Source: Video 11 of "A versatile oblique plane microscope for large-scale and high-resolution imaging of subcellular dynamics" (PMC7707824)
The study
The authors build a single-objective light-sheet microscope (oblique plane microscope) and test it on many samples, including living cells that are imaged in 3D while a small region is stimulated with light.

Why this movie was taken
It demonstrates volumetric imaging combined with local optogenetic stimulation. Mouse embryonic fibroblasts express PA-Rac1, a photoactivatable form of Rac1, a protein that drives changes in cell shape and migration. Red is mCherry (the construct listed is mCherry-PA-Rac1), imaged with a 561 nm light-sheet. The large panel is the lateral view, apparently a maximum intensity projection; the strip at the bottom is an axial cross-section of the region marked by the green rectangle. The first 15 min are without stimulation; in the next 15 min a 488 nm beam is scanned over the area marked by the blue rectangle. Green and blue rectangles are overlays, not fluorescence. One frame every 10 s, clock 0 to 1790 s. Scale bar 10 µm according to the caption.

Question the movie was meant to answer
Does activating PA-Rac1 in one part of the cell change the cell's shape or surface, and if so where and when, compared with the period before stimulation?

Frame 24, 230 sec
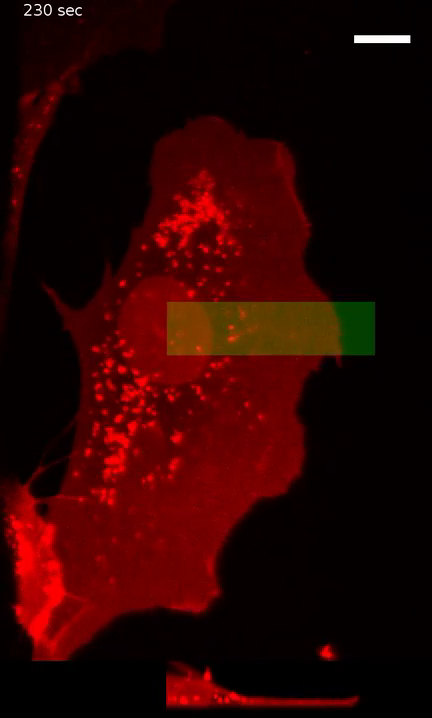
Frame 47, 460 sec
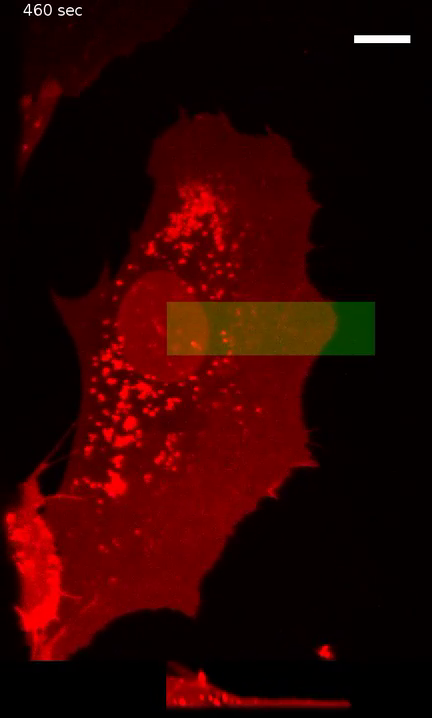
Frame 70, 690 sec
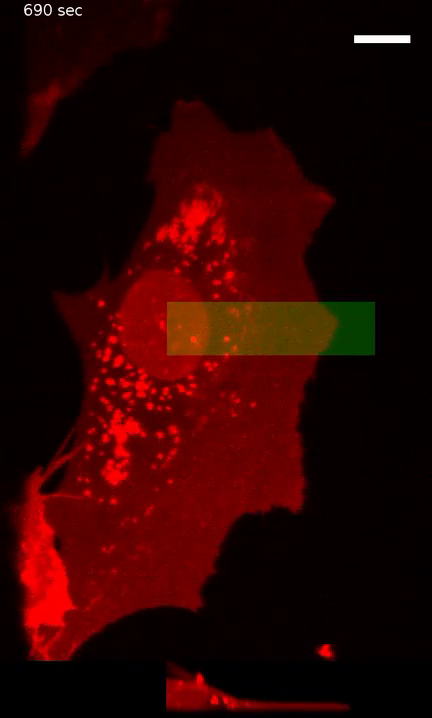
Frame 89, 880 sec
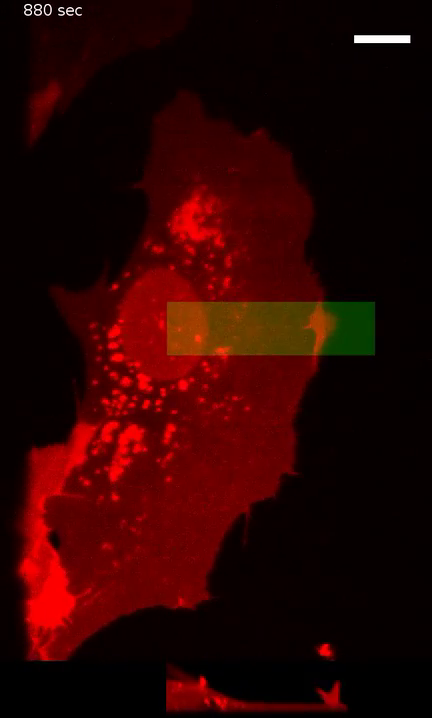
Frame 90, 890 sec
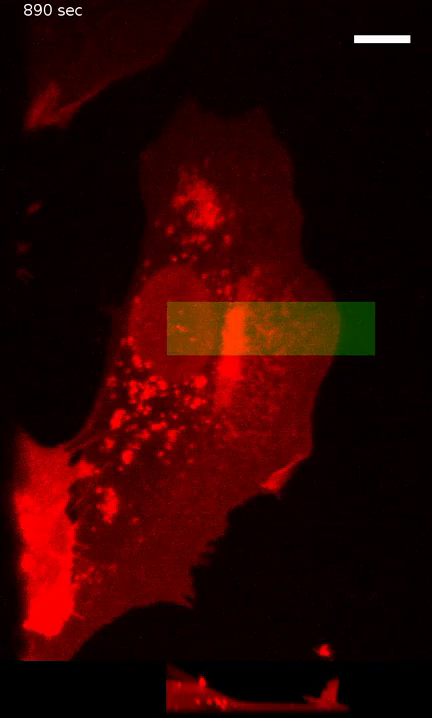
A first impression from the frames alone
Light may enlarge an existing fold cycle of about 4-5 min rather than start a new one. Seen: before light, the strip margin lifts at about 60, 310, 540 (weakly) and 850 s. During light, the large folds stand at about 1170, 1470 and 1710 s. Main intervals are about 230-310 s in both periods, but inward travel rises from 6-7 µm to about 14-17 µm. Smaller folds at about 350, 1260 and 1300 s break the regularity. Inference: an intrinsic actin or mechanical cycle could set the timing while active Rac1 sets how much sheet is built per cycle. Few cycles and a probable gap at 900 s limit confidence.

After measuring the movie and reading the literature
Light makes folds travel further; fixed rhythm not shown
In the one cell filmed, small folds already rose from the edge before Rac1 was switched on by light, and from about four and a half minutes into the light some folds became wider and travelled much further inward, but the film has too few folds to show that a built-in 4-5 minute rhythm stayed the same.

What is missing comes first. This is one cell with one light exposure. A second PA-Rac1 cell, a fold-level control, a dose series and an hour-long recording are not available, and Video 12 is the same cell again. The regularity test that could be run went against a clock: counting every listed fold, 6 per half, intervals are as irregular as random times (p = 0.69 in both halves). With so few folds it does not exclude one.

The margin was folding before light. In the cross-section it lifts at about 60, 310, 540 (weakly) and 850 s, and during light at 1170, 1470 and 1710 s with smaller folds between. The 850 s fold reached 6.4 µm, as tall as the first large light fold (6.1 µm). Its travel is unknown because of a probable gap of about 200 s at 900 s; frame 90 also carries a misplaced lateral image.

What changes is reach. With folds merged along the right margin, those travelling over 6 µm number 0 of 5 before and 3 of 7 during light, or 0 of 2 and 5 of 7 at a stricter threshold. Counted per band they are 0 of 10 and 29 of 38, but bands share folds. Inside the strip the contrast is milder, about 9 µm against mostly 9-18 µm, and nearly disappears with a low height floor. Height hardly changes. The increase is also late: the first 250 s of light show none.

Timing is undecided. The 230-310 s intervals need the large folds to be picked by eye. Just below the strip, edge peaks at y 380-420 rise from 0-1 to 4, and folds come at about 1170, 1320, 1470 and 1710 s. But over 14 right-margin sites peaks total 41 before and 50 during, 6 sites up and 4 down, and the number of distinct folds does not clearly rise. I therefore claim neither a kept clock nor a faster one.

The source paper already reports, in 7 PA-Rac1 cells, faster and longer protrusions with no significant change in frequency, and no change in 6 controls. Lifting, power-dependent PA-Rac1 ruffles are published, as are recurrent fibroblast dorsal ruffles of similar speed with a period near 6 min in one example. Rac1 inhibition lengthens the lamellipodial period in growth cones.

Seen in one cell: folds before light, longer-travelling folds during it. Untested: that light caused it, and any clock or recovery mechanism.

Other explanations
1. Fixed 4-5 min clock with light changing amplitude only (reader). For: main-fold intervals overlap (3 and 2 intervals); total edge peaks 41 to 50, 6 of 14 sites up and 4 down, so no clear frequency change overall; merged fold number does not clearly rise; the paper's edge frequency is unchanged. Against: all-fold timing no more regular than random; quiet from about 560 to 820 s; height little changed; at y 380-420 edge peaks go from 0-1 to 4. An unchanged count is not proof of a clock. About 0.15.

2. Excitable margin with recovery, Rac1 lowering threshold: a possible mechanism for the best explanation rather than a separate observation. For: at y 380-420 waves follow protrusion peaks near 1280, 1450, 1680 s; band speed 5.2 µm/min is near 0.12 µm/s for published dorsal ruffles. Against: frequency rise only at some sites; not tested. About 0.35 as mechanism.

3. Slow drift or spontaneous change unrelated to light. For: one cell, probable gap, full-height fold already at 860 s, no increase for 250 s after light starts. Against: the paper's light-exposed controls; long folds centre near the illuminated margin. About 0.17.

4. Display artefact. For: brightness step, misplaced frame 90. Against: ratio-based detector, cross-section shape, Video 12. About 0.03.

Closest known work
Nearest: PMC7707824 (source, opened): same cell; edge speed and duration up, frequency not significantly changed in 7 cells. Left as new: only a one-cell description that folds preceded light and travelled further during it.

PMC8042924 (opened in passages): PA-Rac1 ruffles lift off from peripheral lamellipodia and propagate dorsally, citing Begemann et al. 2019 (not opened); ruffle length depends on laser power, and repeated stimulation raises height. Differs: no spontaneous against light-driven interval in the passages read.

PMC4289068 (opened in passages): spontaneous circular dorsal ruffles in fibroblasts, typical 6 min period in one disk-shaped example, mean speed 0.12 µm/s in 38 cells, recovery time growing with size. Differs: circular, no Rac1 stimulation.

PMC4713067 (opened in passages): Rac1 inhibition lengthens the lamellipodial period in growth cones, which goes against Rac1-independent timing, in another cell type.

PMC8942371 (opened in passages): local PA-Rac1 enhances protrusions and restricts retractions in HT1080; no fold timing in passages read.

PMC4029798 (opened in passages): PA-Rac1 gives extension then peripheral ruffling in PC-3 cells; no period in passages read.

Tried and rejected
I first read 10 against 38 band-events as more folds under light. Merging bands gives 5 against 7, 2 against 7 or 7 against 3 depending on threshold, so that claim is withdrawn; only greater travel is kept. A claim of frequency rise along the whole margin is also withdrawn (41 against 50 peaks).

First height map clipped tall folds; redone. The excess-area signal drifts with sheet thinning and was not used. Low-floor crest tracks run into thickening near the nucleus, which is why I used 2 µm, but the low-floor result is reported as adverse. The interval across 900 s was discarded because of the gap. Top and left margins are imperfect internal controls; upper-right bands (y 170-215) had no event in either half, although a neighbouring band at y 200-220 had one 4.5 µm event during light.

